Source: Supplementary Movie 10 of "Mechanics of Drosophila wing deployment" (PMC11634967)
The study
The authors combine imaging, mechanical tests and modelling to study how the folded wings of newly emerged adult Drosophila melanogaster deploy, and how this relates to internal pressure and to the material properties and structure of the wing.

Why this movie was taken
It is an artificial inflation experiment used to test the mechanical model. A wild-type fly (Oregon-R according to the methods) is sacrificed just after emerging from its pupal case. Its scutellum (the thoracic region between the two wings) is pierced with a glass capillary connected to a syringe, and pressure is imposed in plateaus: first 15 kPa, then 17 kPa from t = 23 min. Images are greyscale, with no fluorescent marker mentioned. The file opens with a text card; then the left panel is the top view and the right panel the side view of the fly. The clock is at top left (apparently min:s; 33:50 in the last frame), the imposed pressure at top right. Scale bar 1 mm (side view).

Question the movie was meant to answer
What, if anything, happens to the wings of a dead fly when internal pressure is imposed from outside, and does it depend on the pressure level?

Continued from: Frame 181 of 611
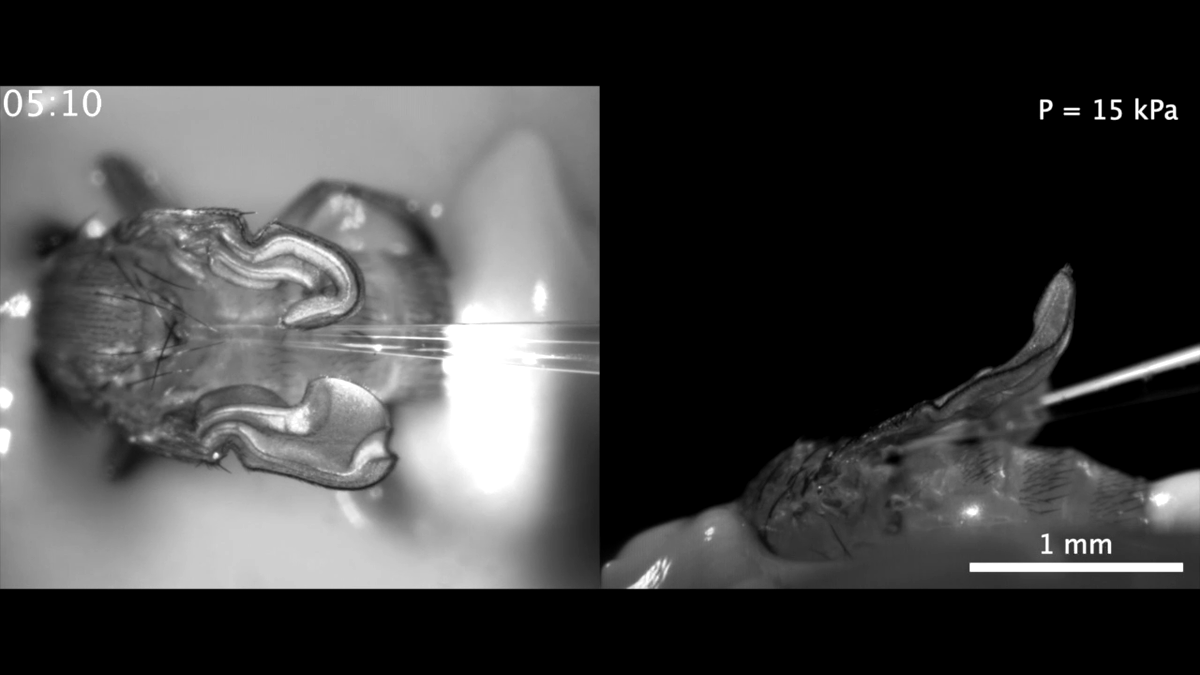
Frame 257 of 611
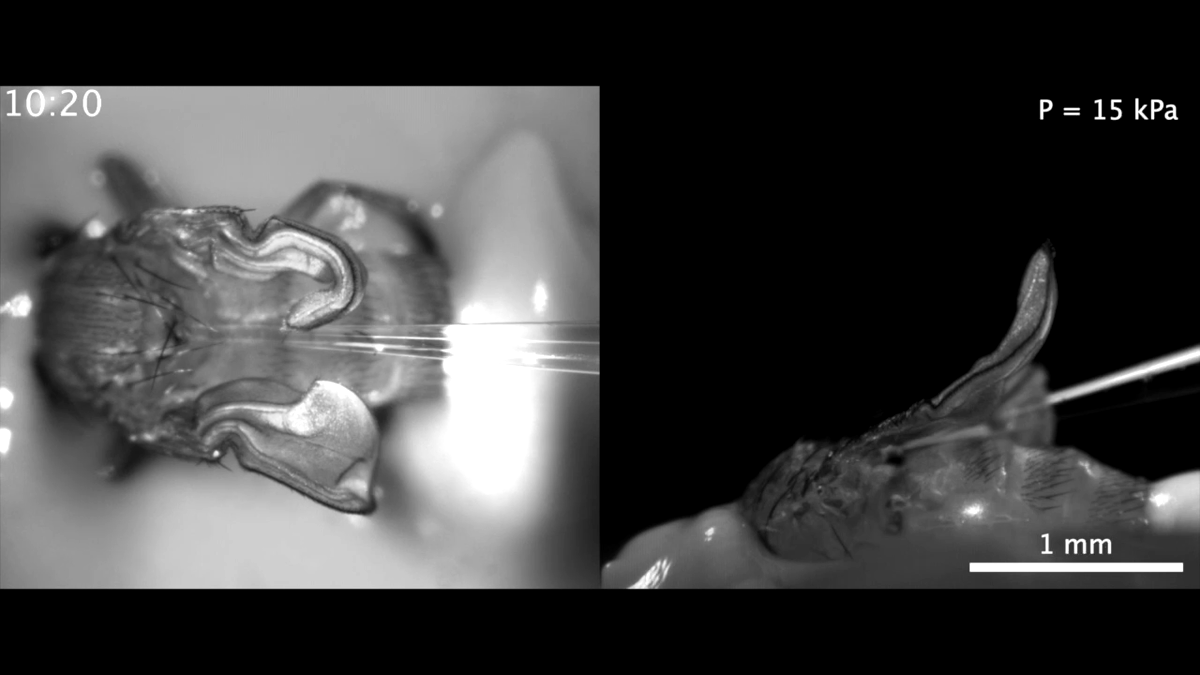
The left wing gives way at its last distal crease and then stalls at 15 kPa. Most of the change falls between 05:10 and 06:50: the notched fold near the tip opens, the distal outer margin straightens away from the midline, and the tip rises by roughly 0.1 mm. After about 07:40 the blade barely moves and its tip even sinks slightly, although the pressure readout is unchanged.

The body behaves in step. The thorax and abdomen, which had been swelling, stop near 07:00 and then settle by several micrometres. Less fluid or pressure is therefore probably reaching the tissue, so the stall need not mean that the soft cuticle and epithelium have reached mechanical balance. The proximal folds and a small tip remnant stay closed either way.

The tip stays raised with its crease mostly open, and the blade sweeps up in a smooth curve, so fold rotation alone now explains the lift less well. Unequal lengthening of the two sheets is more plausible, though not shown directly. The blade remains thin, with no sign of the sheets parting. The right wing's inner folds loosen slightly but stay packed.

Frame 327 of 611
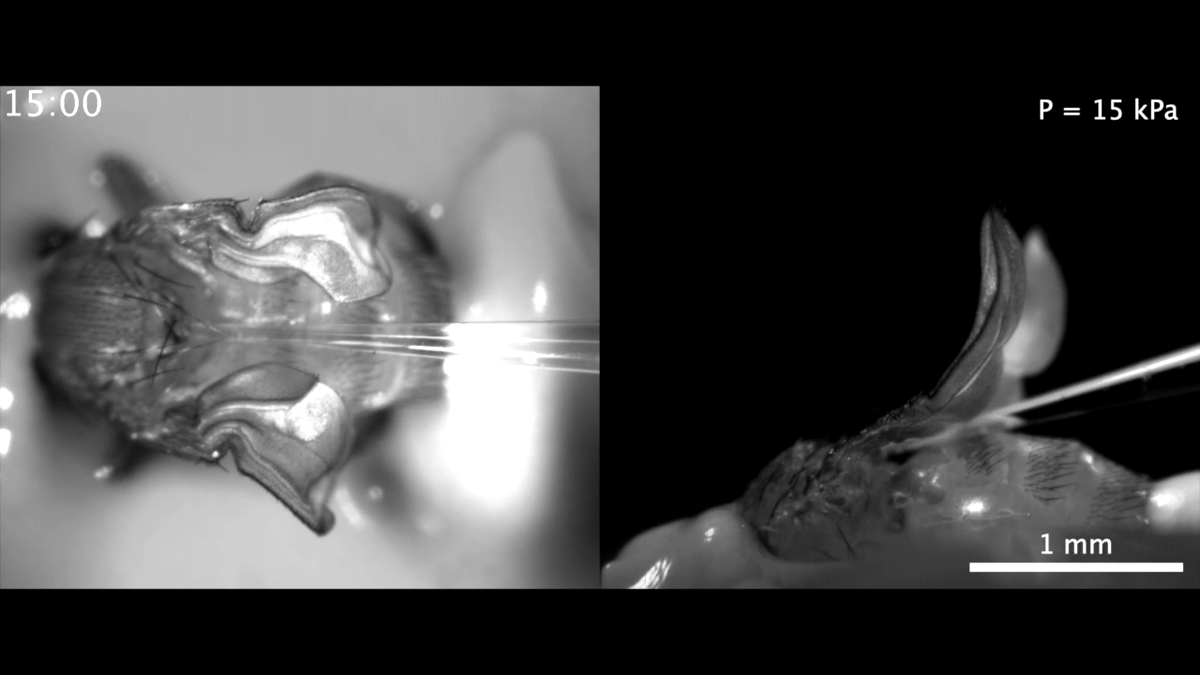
The right wing now deploys too, about ten minutes after the left, still at 15 kPa, so its earlier resistance was a delay rather than a block. Both wings hold until about 11:50. By 12:40 the right distal fold has begun to turn, and by 14:10 it has swung up behind the left wing, exposing a smooth inner blade and leaving a notched crease near the tip. The left wing followed the same order, which suggests that the folding pattern sets the route while local resistance and fluid access set the timing.

The left wing also moves again: its tip rises nearly 0.2 mm and curls toward the head, while its proximal membrane spreads. The body joins in. At 12:00 the sagging thorax lifts slightly, and the back of the abdomen rises about 0.03 mm over the next two minutes. Both wings and the abdomen responding together point to a shared cause, most likely better fluid delivery through the thorax, rather than two creases yielding by coincidence.

The left blade shows no ballooning. The right wing's broad profile is out of focus and viewed obliquely, so it is not evidence that its sheets have separated.

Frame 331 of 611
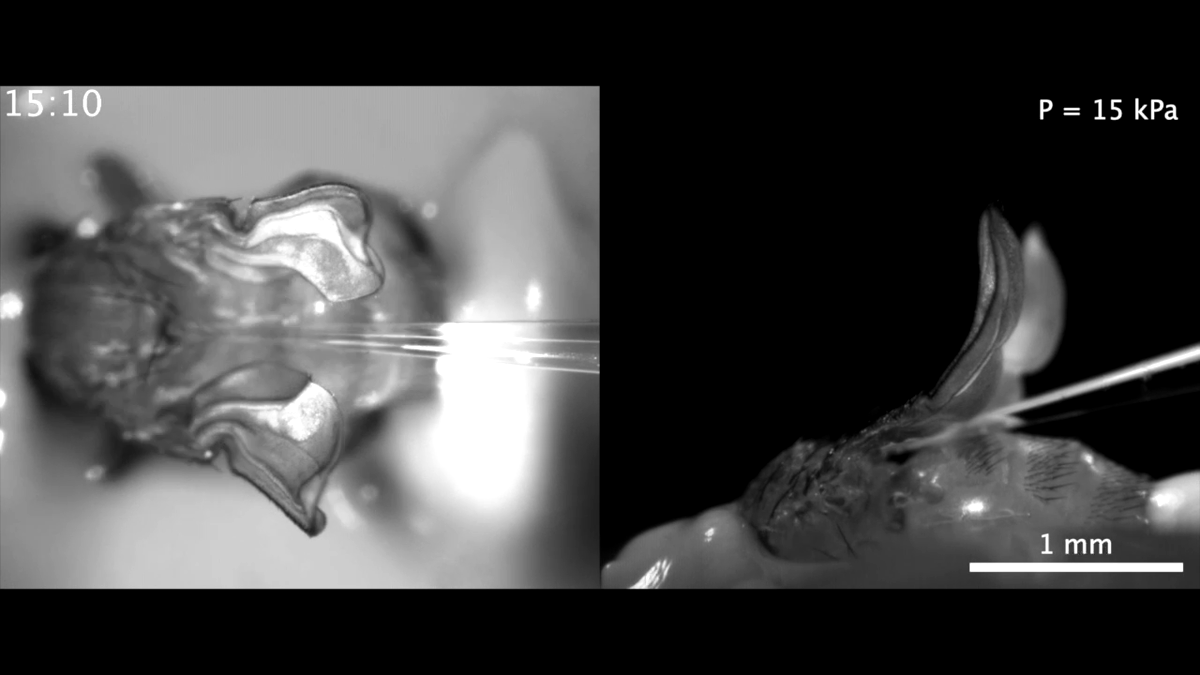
Both wings hold their partly deployed shapes over these ten seconds at 15 kPa. In the side view the left blade keeps its height and its upward curve toward the head, and the right blade keeps its outline behind it. The top view was refocused onto the raised wings, so the blurred thorax and abdomen and the slight shift of the wing outlines are not tissue movement.

The sharper view of the wings shows a small crease still folded near the right tip, beside its smooth inner blade, while the proximal folds of both wings remain. Deployment is therefore incomplete on both sides, and the remaining folds apparently resist this load on the scale of seconds. Earlier pauses ended in renewed opening, so this one need not be a final balance; slow creep or fluid entry could continue below what ten seconds reveals. The left blade still shows no ballooning.

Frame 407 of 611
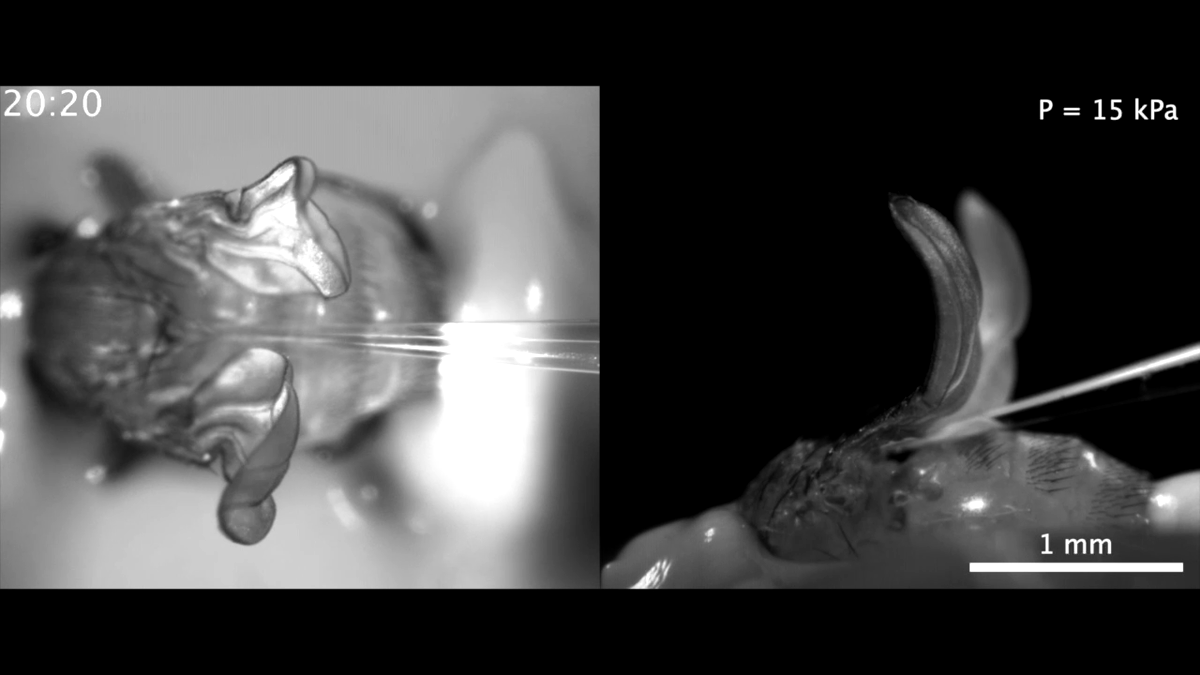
The left wing now mainly bends rather than lifts, still at 15 kPa. Its tip travels about 0.45 mm toward the head but gains less than 0.1 mm in height. The bend builds gradually from 15:10, then speeds up three- to fourfold just after 20:00. Seen from above, the distal blade rolls over so that its rear, presumably ventral, face comes into view. A dorsally concave curl strengthens the idea that the ventral sheet is lengthening more than the dorsal one while ties hold them together, although release of residual creases could also bend the blade.

The right wing lags but follows, rising about 0.15 mm and leaning toward the head as membrane behind its tip crease is exposed.

The abdomen swells slowly throughout and makes a small extra rise just after 20:00, so the faster bending probably reflects better fluid delivery as well as yielding cuticle. The left tip's rounded knob is probably the curl seen end-on, since its side profile stays tapered without ballooning. The proximal folds persist, so deployment remains incomplete.

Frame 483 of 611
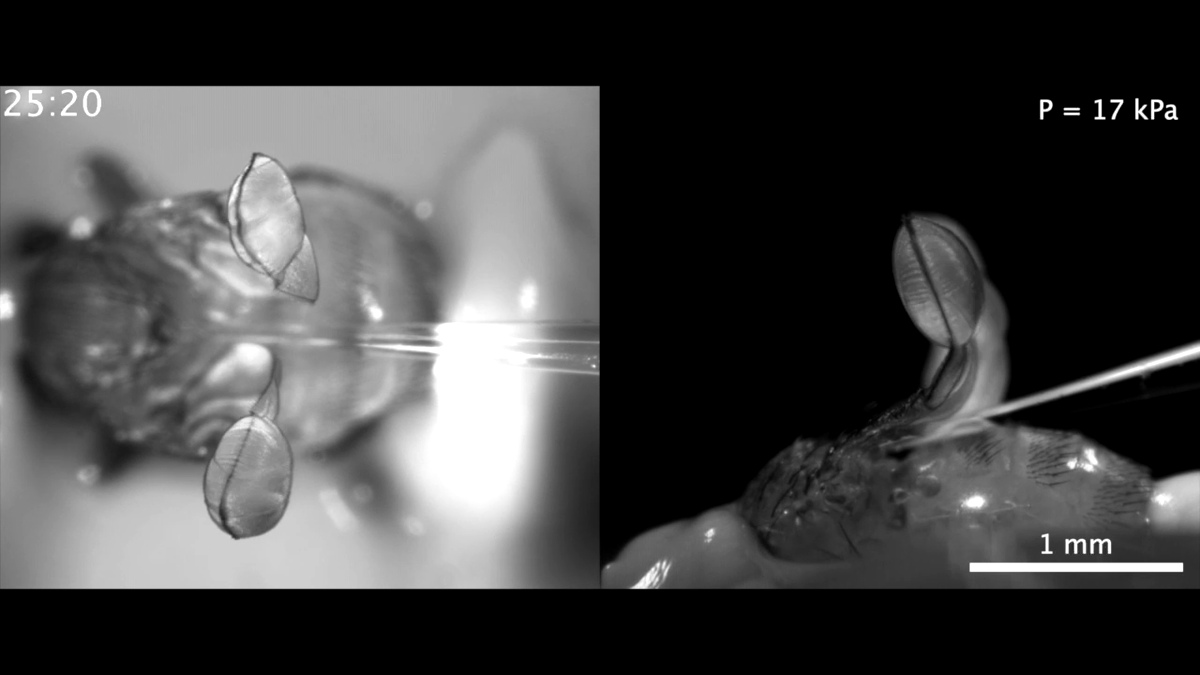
At 17 kPa both wings switch from curling to ballooning, so the links between dorsal and ventral sheets have evidently failed across much of each distal blade. Until 23:00, still at 15 kPa, both wings kept curling: the left tip moved about 0.3 mm toward the head and dipped, its blade thin in profile, while the right rolled over as the left had.

By 23:10, within about ten seconds of the step, fluid has parted the left sheets in a blister near the middle of the exposed blade, at the bend beside the leading margin. Both faces bulge. The blister then runs mainly toward the tip, which stays thin at first and is taken in by about 24:50; its lower end hardly advances, and the narrow proximal blade still resists. By 25:20 it is a smooth sac about 0.65 mm long and 0.4 mm wide. The dark seam is probably the leading margin, where the sheets stay joined; wrinkles across it suggest that bulging has shortened the blade, consistent with the lost curl. The right wing balloons after 24:20.

Spread from one blister suggests each broken link overloads its neighbours. The timing implicates pressure, though prior creep may have weakened the links.

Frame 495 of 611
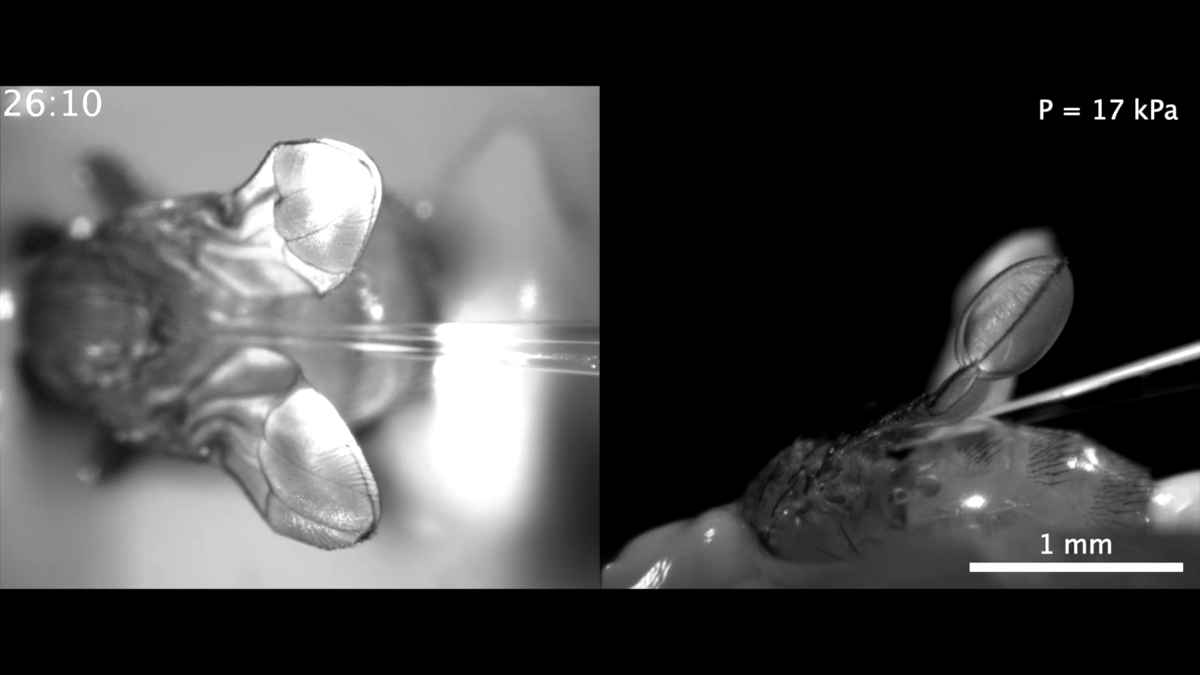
The ballooned wings now straighten: each distal sac swings from leaning over the head to leaning toward the abdomen, while 17 kPa is held. The left sac turns by about 60°, mostly between 25:30 and 25:50, then slows. The right makes its main turn about ten seconds later, between 25:50 and 26:00.

The left sac stays roughly 0.65 by 0.4 mm, so it is reorienting far more than growing. Its seam, bent forward from the narrow proximal blade at first, ends nearly in line with it. This supports the idea that the curl depended on tied sheets: once they part, pressure probably rounds the sac and pushes the bend at its base open. Release of a proximal crease could contribute.

From above, each sac now shows a sharp edge against the still flat, folded proximal blade, scalloped on the right wing. This is probably the separation front, held where links or veins resist. Some links therefore still bear 17 kPa.

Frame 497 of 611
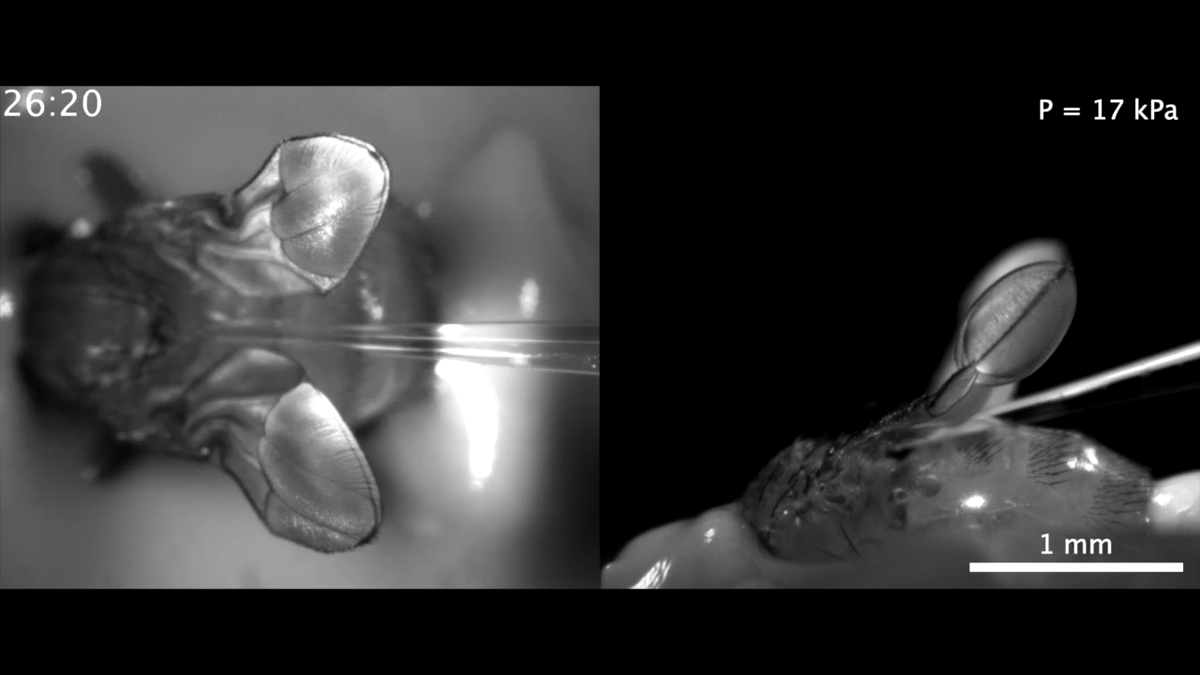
Both ballooned wings keep tipping toward the abdomen at 17 kPa, more slowly than in the main swing but without settling. In the side view the right sac's top drops roughly 0.05 mm as it leans back, and the left sac turns by another 5° or so, about as much as in the ten seconds before. That lag fits the right wing having turned later. Steady turning suggests that pressure is still pushing each bend open against tension in the sheets and resistance at the narrow base, with viscous creep or fluid entry probably setting the pace; there is no sign yet of a mechanical balance.

Neither sac grows measurably, and the scalloped edge against the flat proximal blade holds its place on both wings. The surviving dorsal-ventral links or veins there therefore show no visible further failure over these ten seconds. The wrinkles across the left leading margin persist, so that seam still restrains the bulging sheets; they only look clearer because glare has fallen.

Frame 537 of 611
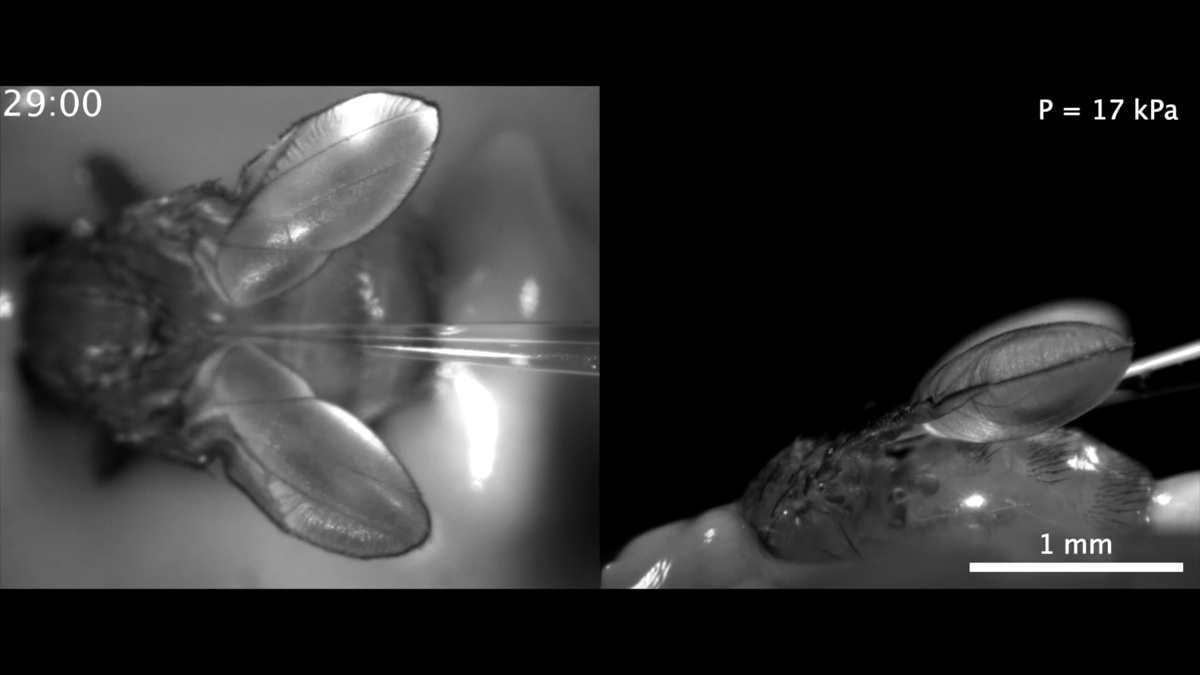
Ballooning now spreads toward the hinge in both wings at a constant 17 kPa, so dorsal-ventral links that held earlier are probably failing too. In the left wing, membrane just beyond the old scalloped edge bulges by 26:50. The sac then lengthens from about 0.7 to 1 mm by 29:00 as the proximal lobe fills. The right sac extends by 27:40, but its inner proximal lobe fills mainly after 28:20.

As the proximal blade inflates, each wing swings down over the abdomen. The left does so mostly by 27:40, continuing its earlier turn at much the same pace; the right first lifts a little after 27:40 and then drops markedly after 28:20. Pressure probably rounds out the bent base and opens its remaining folds. A wider sac also puts more tension on its rim, which could keep breaking links without added pressure.

The old edge persists as a curved line across inflated membrane, so it was probably partly a crease or vein. The wrinkled leading margin still holds.

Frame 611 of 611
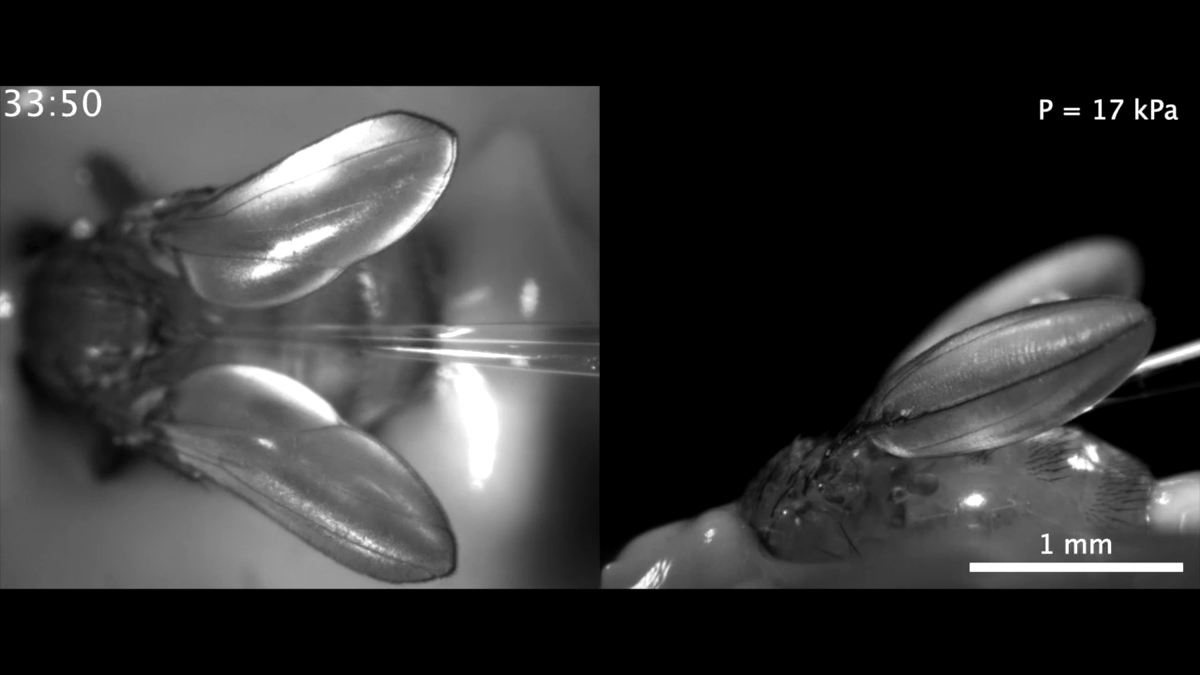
Ballooning now reaches nearly to the hinge in both wings at 17 kPa, and the last proximal folds open, so few dorsal-ventral links probably still bear load across the blade. The left sac lengthens from about 1 to 1.45 mm but stays roughly 0.5 mm thick, with most of the gain coming from the filling base.

Filling the base also lifts both wings, reversing their earlier descent: the right rises mainly between 30:30 and 31:20, the left by 32:10. Pressure probably stiffens the narrow root as it rounds out. The left leading margin stays kinked near the hinge until 33:00; as it straightens by 33:50 the left tip drops back by nearly 0.1 mm, while wrinkles fade on both wings. The seam therefore stays joined but unfolds or stretches, so residual bends, not bulging alone, probably caused the wrinkles.

Imposed pressure thus opened the dead fly's wings at 15 kPa, and ballooning followed the step to 17 kPa. The result is a pair of short sacs, not functional blades. Without a longer 15 kPa hold, time-dependent weakening cannot be excluded.

